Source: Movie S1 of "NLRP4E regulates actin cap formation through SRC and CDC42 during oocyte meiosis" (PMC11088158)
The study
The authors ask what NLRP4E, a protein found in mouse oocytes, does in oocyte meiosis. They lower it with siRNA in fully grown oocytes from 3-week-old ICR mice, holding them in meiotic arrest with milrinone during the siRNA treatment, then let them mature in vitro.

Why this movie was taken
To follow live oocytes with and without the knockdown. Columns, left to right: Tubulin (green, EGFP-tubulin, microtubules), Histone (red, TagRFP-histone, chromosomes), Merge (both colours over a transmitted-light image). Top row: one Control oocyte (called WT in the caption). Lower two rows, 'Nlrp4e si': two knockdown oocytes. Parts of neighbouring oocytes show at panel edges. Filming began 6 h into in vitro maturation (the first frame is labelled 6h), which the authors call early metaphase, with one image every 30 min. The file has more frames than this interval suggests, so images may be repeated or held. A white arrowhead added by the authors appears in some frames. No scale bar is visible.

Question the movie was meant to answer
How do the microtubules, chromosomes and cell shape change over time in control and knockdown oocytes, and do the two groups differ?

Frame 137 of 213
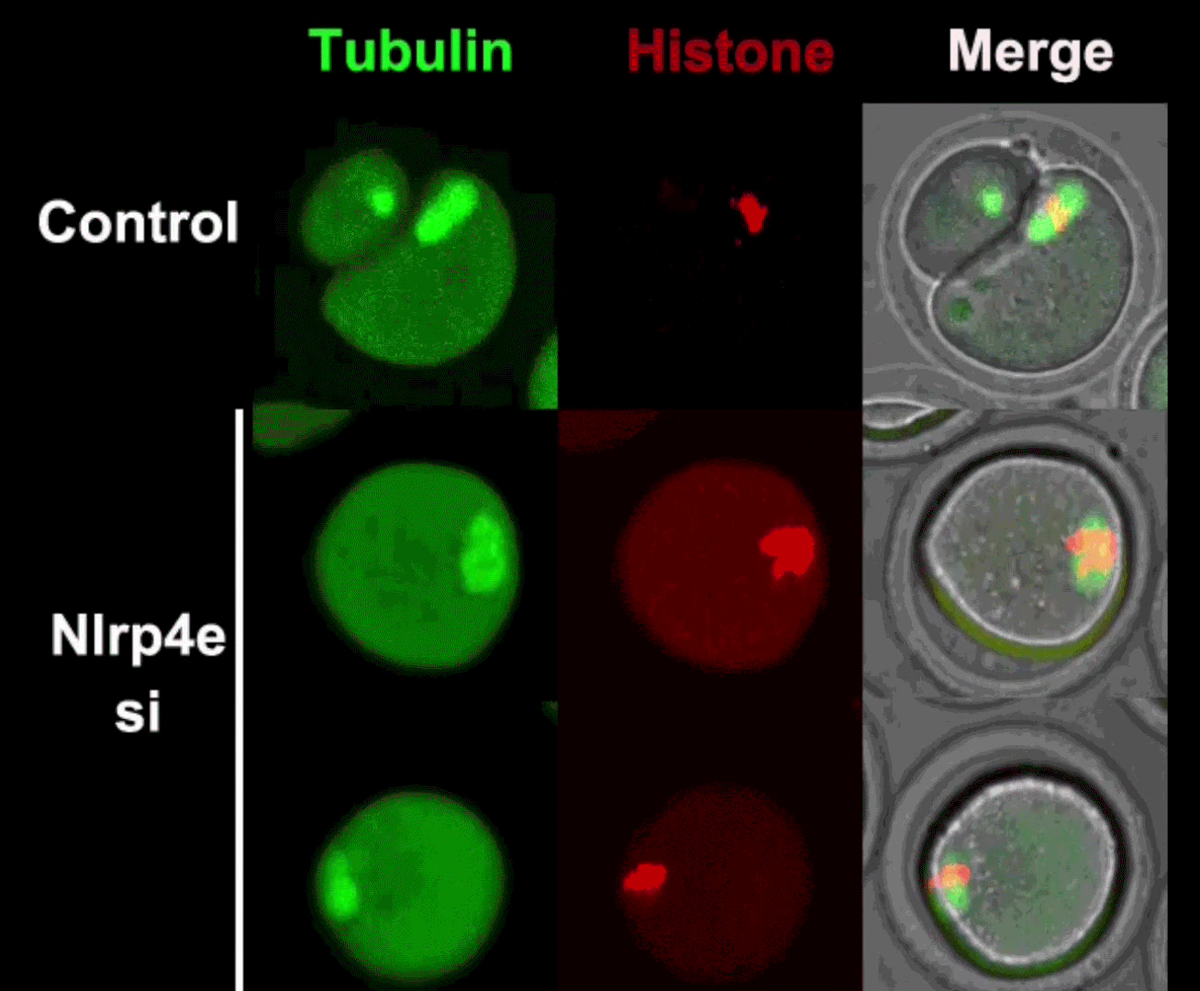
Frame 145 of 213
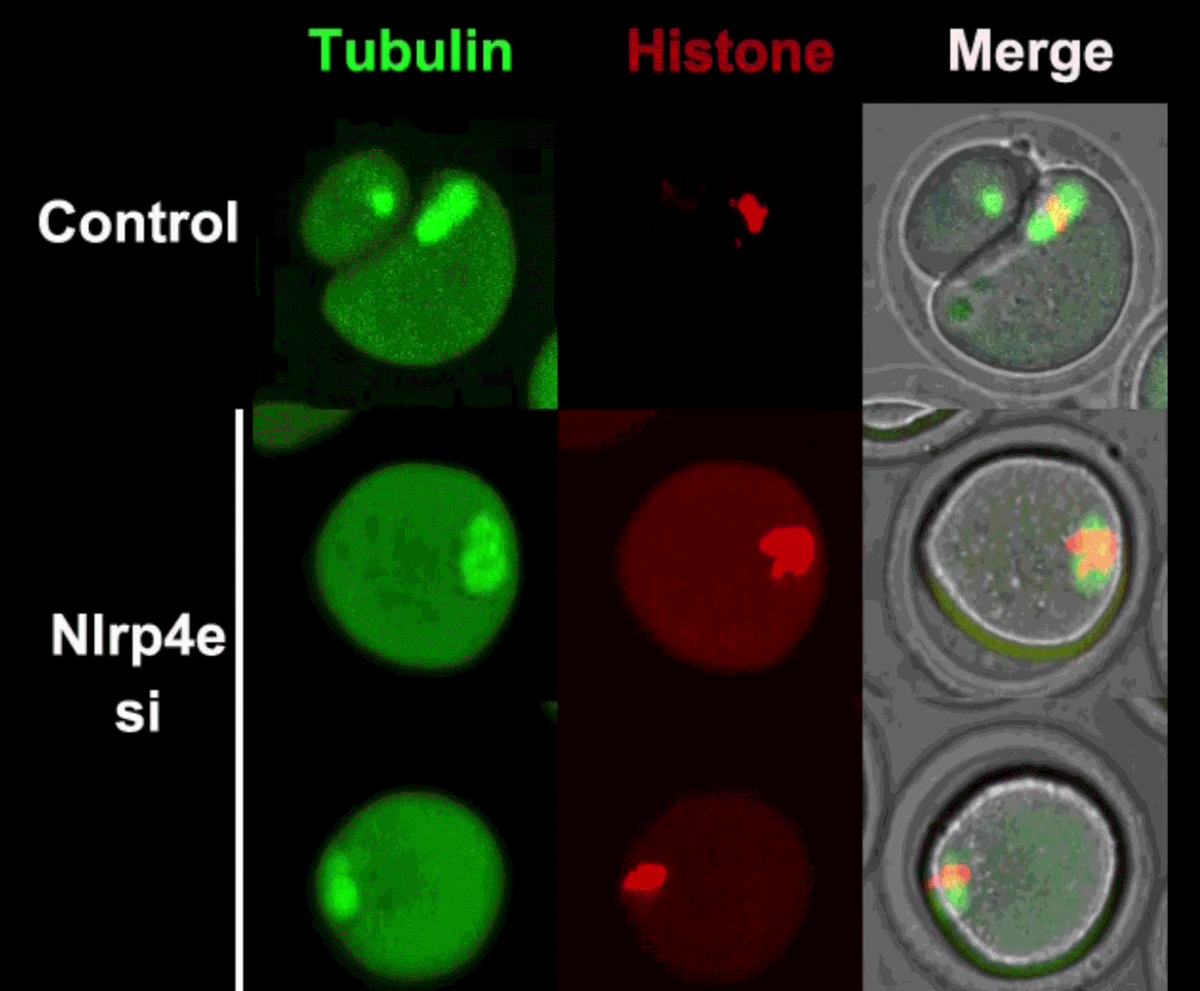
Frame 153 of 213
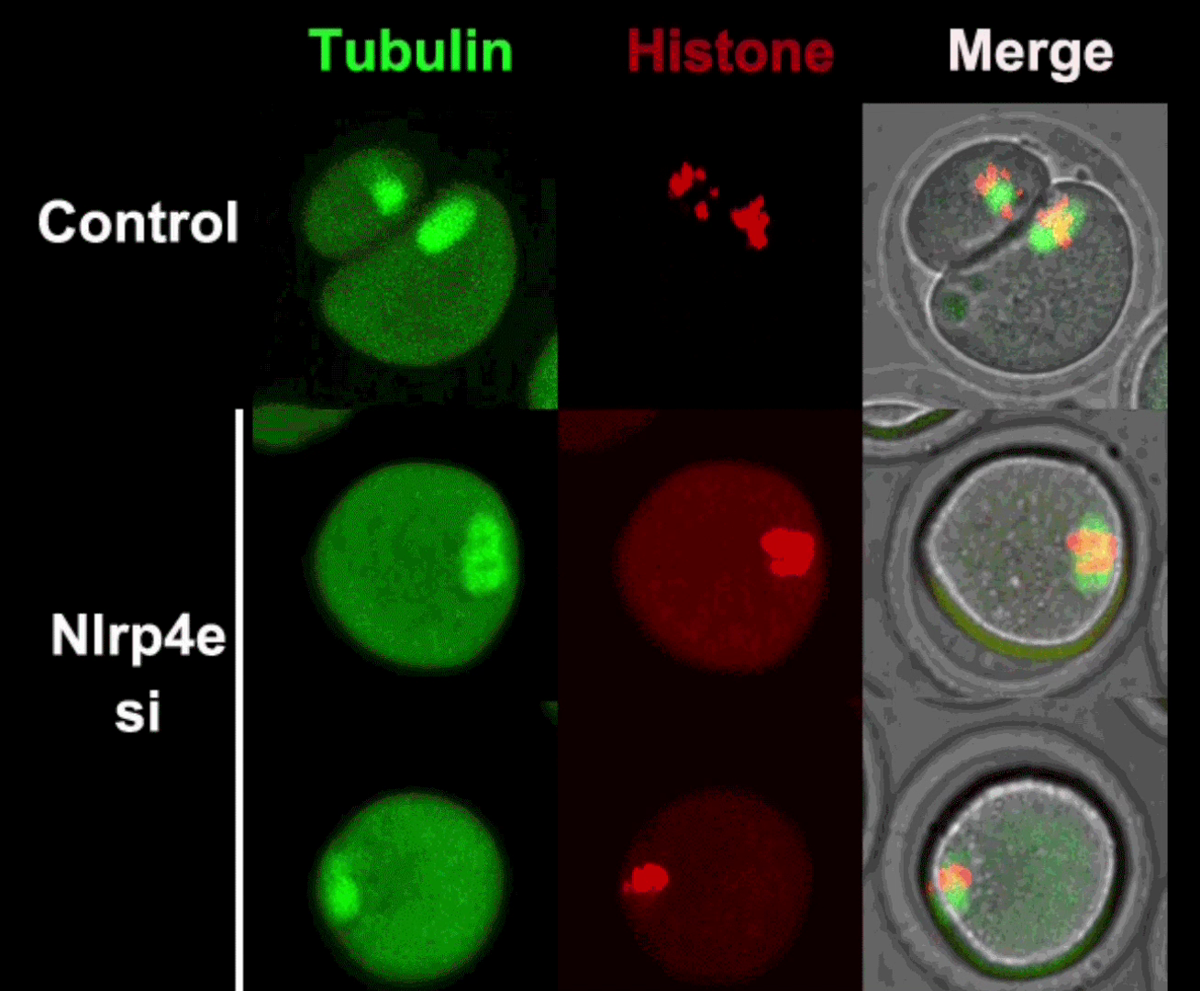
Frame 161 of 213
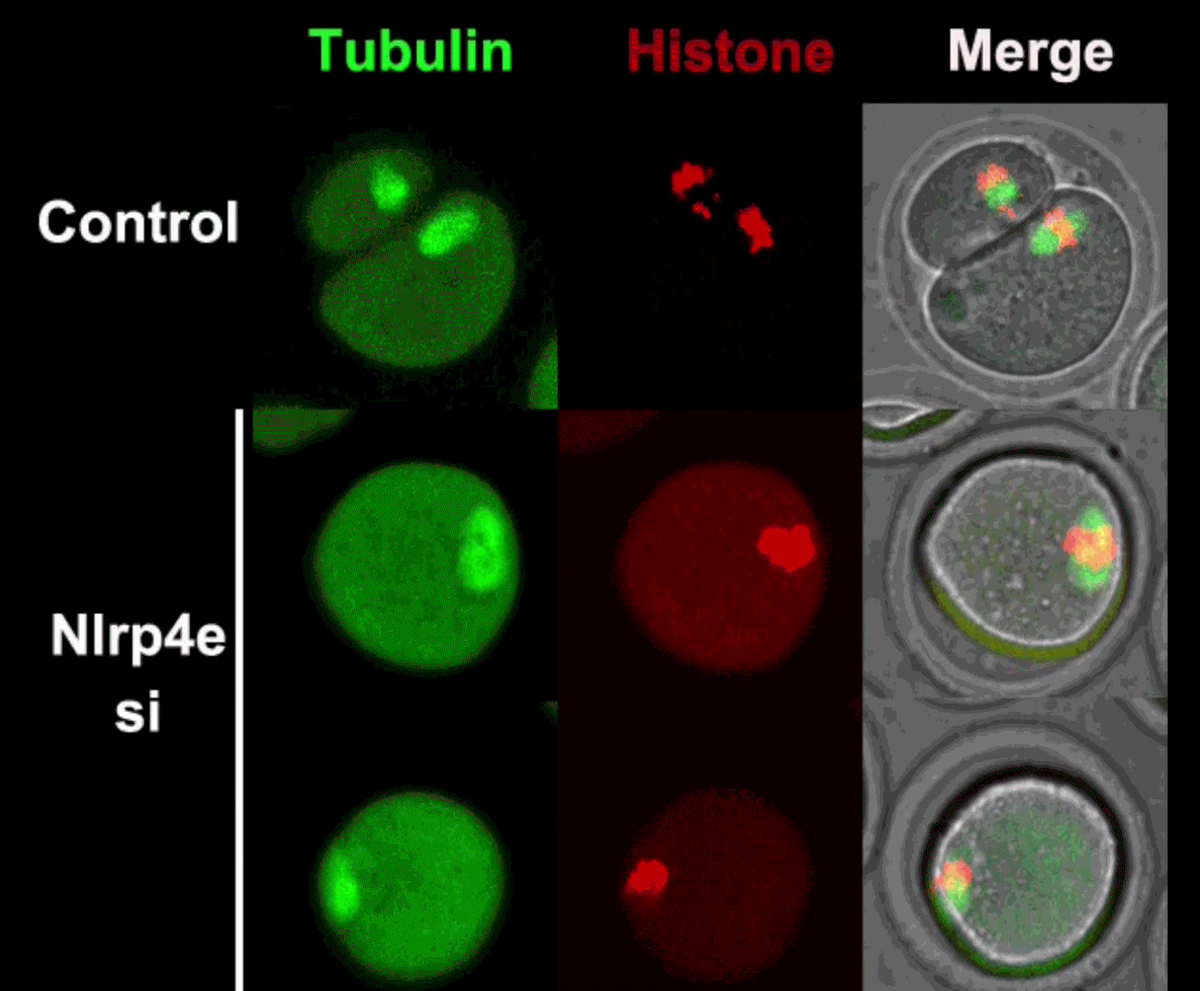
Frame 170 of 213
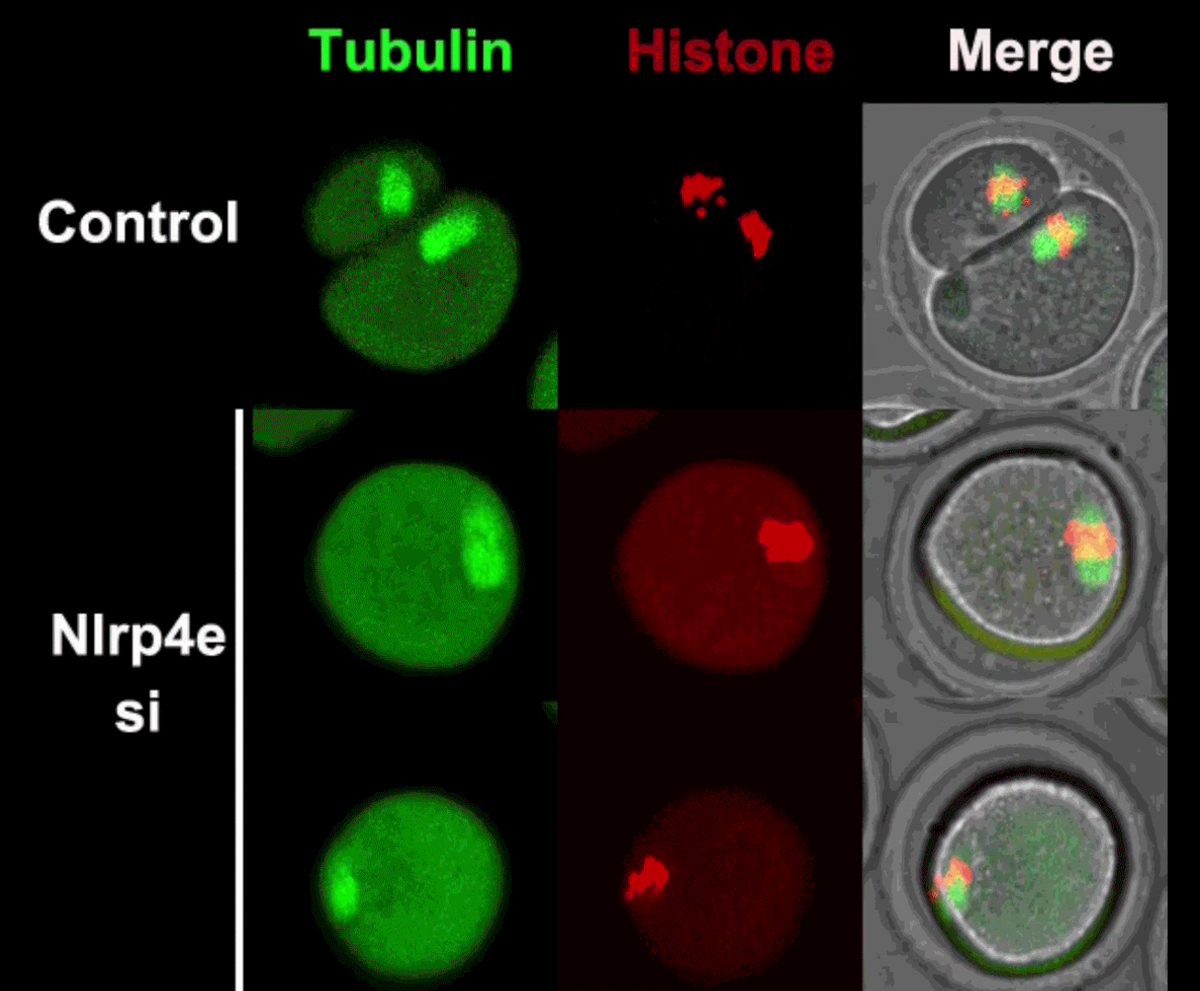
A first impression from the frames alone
The giant polar body builds its own meiosis II spindle, aligning about 1.5 h after the oocyte. Seen: after division the smaller cell has only a tubulin spot and faint histone signal (137, 145), then scattered chromosomes round a flared microtubule mass (151, 153), a blocky spindle (163, 169) and a compact plate (178 to 211). The oocyte already has a band-like plate at 157. Inference: both cells share the same meiotic cytoplasm, yet the smaller one aligns later, so cell size or the share of spindle-assembly factors may set the pace. A small polar body normally does not keep an ordered spindle for long.

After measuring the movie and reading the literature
An oversized polar body builds its own spindle
In the single untreated mouse egg filmed, the unusually large first polar body builds an orderly two-ended spindle with lined-up chromosomes, apparently 1 to 1.5 hours after its sister cell, but that delay rests on one pair of cells whose chromosomes move in and out of focus.

What cannot be tested comes first. There is one dividing oocyte, apparently one optical plane, and no measure of CDK1 or response to activation. Everything below is 1 of 1.

This control oocyte does not divide in the usual very unequal way. Its meiosis I spindle separates chromosomes while parallel to the cortex and the furrow cuts in beside it (frames 55-90). The polar body takes about 28% of section area.

The 26 distinct images are about 30 min apart. The polar body begins with a round tubulin spot (28 x 24 px, frame 137), shows three chromosome pieces at 147-163, and ends with a 64 x 26 px bipolar spindle carrying one central plate. Four threshold pairs agree on that outcome, and the same measure finds the known meiosis I alignment and anaphase. That part is real.

The delay is weaker. By alignment the oocyte leads by 1 to 1.5 h, with about half an hour of uncertainty; by spindle elongation, 2 h. Against it, polar body histone rises 19-fold between 137 and 147, so its chromosomes had been out of focus in the frames described as faint. While its spindle is round, its axis is poorly defined, and one stricter setting gives less scatter at 155. Later the oocyte itself leaves the plane. Separate in-focus pieces at 147-163 still favour a real, badly timed lag.

The best reading is that an oversized polar body kept enough M-phase cytoplasm to build a metaphase II-like spindle. That cause is inferred. In kind it is known: after DMSO, each half of '2-cell-like' mouse oocytes extruded a second polar body when given a sperm head (PMC4074394), and large polar bodies occur in 11-19% of controls in another study (PMC11095938). What remains is a live sequence in one untreated cell and a tentative lag.

Cell size as pacemaker is untested, and final spindle lengths are similar. An equally good idea is that the polar body kept more of the telophase microtubules: it held about 67-99% of the excess tubulin at frames 106-121. The oocyte is also slow, about 6 h from anaphase to plate against about 2.5 h published (PMC6680117).

In the text, caption and figures I opened (Figs 2-7), the paper does not discuss this polar body. Fig. 2K's other control shows no clear polar body plate. Arrowheads in Fig. 2G mark what look like large polar bodies in knockdown oocytes, so this control is atypical. Three-dimensional imaging of graded polar bodies would decide the cause.

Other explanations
(1) Focus or tilt gives part or all of the apparent lag. For: 19-fold histone jump at 147; the oocyte leaves the plane later. Against: three in-plane pieces at 147-163 gather into one plate, and the axis-free minor width falls from 44 to 26 px; simple rotation of a finished plate does not easily give separate pieces. 35%.
(2) Unequal telophase remnant: the PB had to clear or reuse more midzone microtubules. For: the PB side holds 67-84% of excess tubulin at frame 106, 86-99% at 115 and 79-96% at 121, over three thresholds and small shifts of the cut; saturation probably makes these underestimates. At 137 the PB tubulin ball lies about 20 px from its faint chromosomes. Against: correlation in one cell, one plane; my automatic cut failed at frame 96. Premise seen, causal role untested. 30%.
(3) Cell volume or share of assembly factors sets the pace (first reader). Needs graded PB sizes; cannot be run. Final PB spindle length (64 px) is close to the oocyte's 62-77 px (131 aside) despite about a quarter of the volume, so no obvious size scaling. 10%.
(4) Chance difference in a slow oocyte: anaphase at about 9.5 h (frame 55) but plates only at 15.5-17 h, against about 150 min published (PMC6680117). 25%.
These overlap.

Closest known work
Nearest: PMC4074394 (opened): DMSO-treated mouse oocytes form large PBs including '2-cell-like MII oocytes'; after a sperm head is injected into each half, each extrudes a second polar body. Same: an oversized PB has a working meiosis II apparatus. Differs: treated, no timing of alignment. Left as new: only a live sequence of spindle assembly in one untreated large PB and a tentative 1-1.5 h lag.
PMC11095938 (opened): large PBs (over one third of oocyte diameter) in 19% and 10.9% of control mouse oocytes in two experiments, 37% after FMNL2 loss. PB spindle not mentioned in the passages read.
PMC3690527 (opened): 18% of Cdc42T17N oocytes cleave symmetrically; PB spindle not mentioned in the passages read.
PMC3849472 (opened): pig PB1 chromosomes can complete meiosis II in an enucleated MII oocyte; differs because full-sized cytoplasm is supplied.
PMC6680117 (opened): 3D times of anaphase I to MII; normal deteriorating PB.
PMC3128265 (opened): after failed cytokinesis two spindles form, then fuse.
Kyogoku & Kitajima 2017 was seen only as a citation in PMC12800424: a lead, not a test.

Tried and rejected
Automatic splitting of the two cells failed in half the images; seeded watershed, checked by outline, worked from frame 131 but failed at 96-130, so those telophase numbers were discarded and replaced by a cut at the tubulin neck, which itself failed at frame 96. Held frames as the cause of the sequence: rejected, each stage is a distinct image. Panel offset: about 1 px. Histone intensity as a condensation measure: rejected because of focus and scaling. Spindle scaling with cell size: not seen. Ten searches found no paper timing both cells.

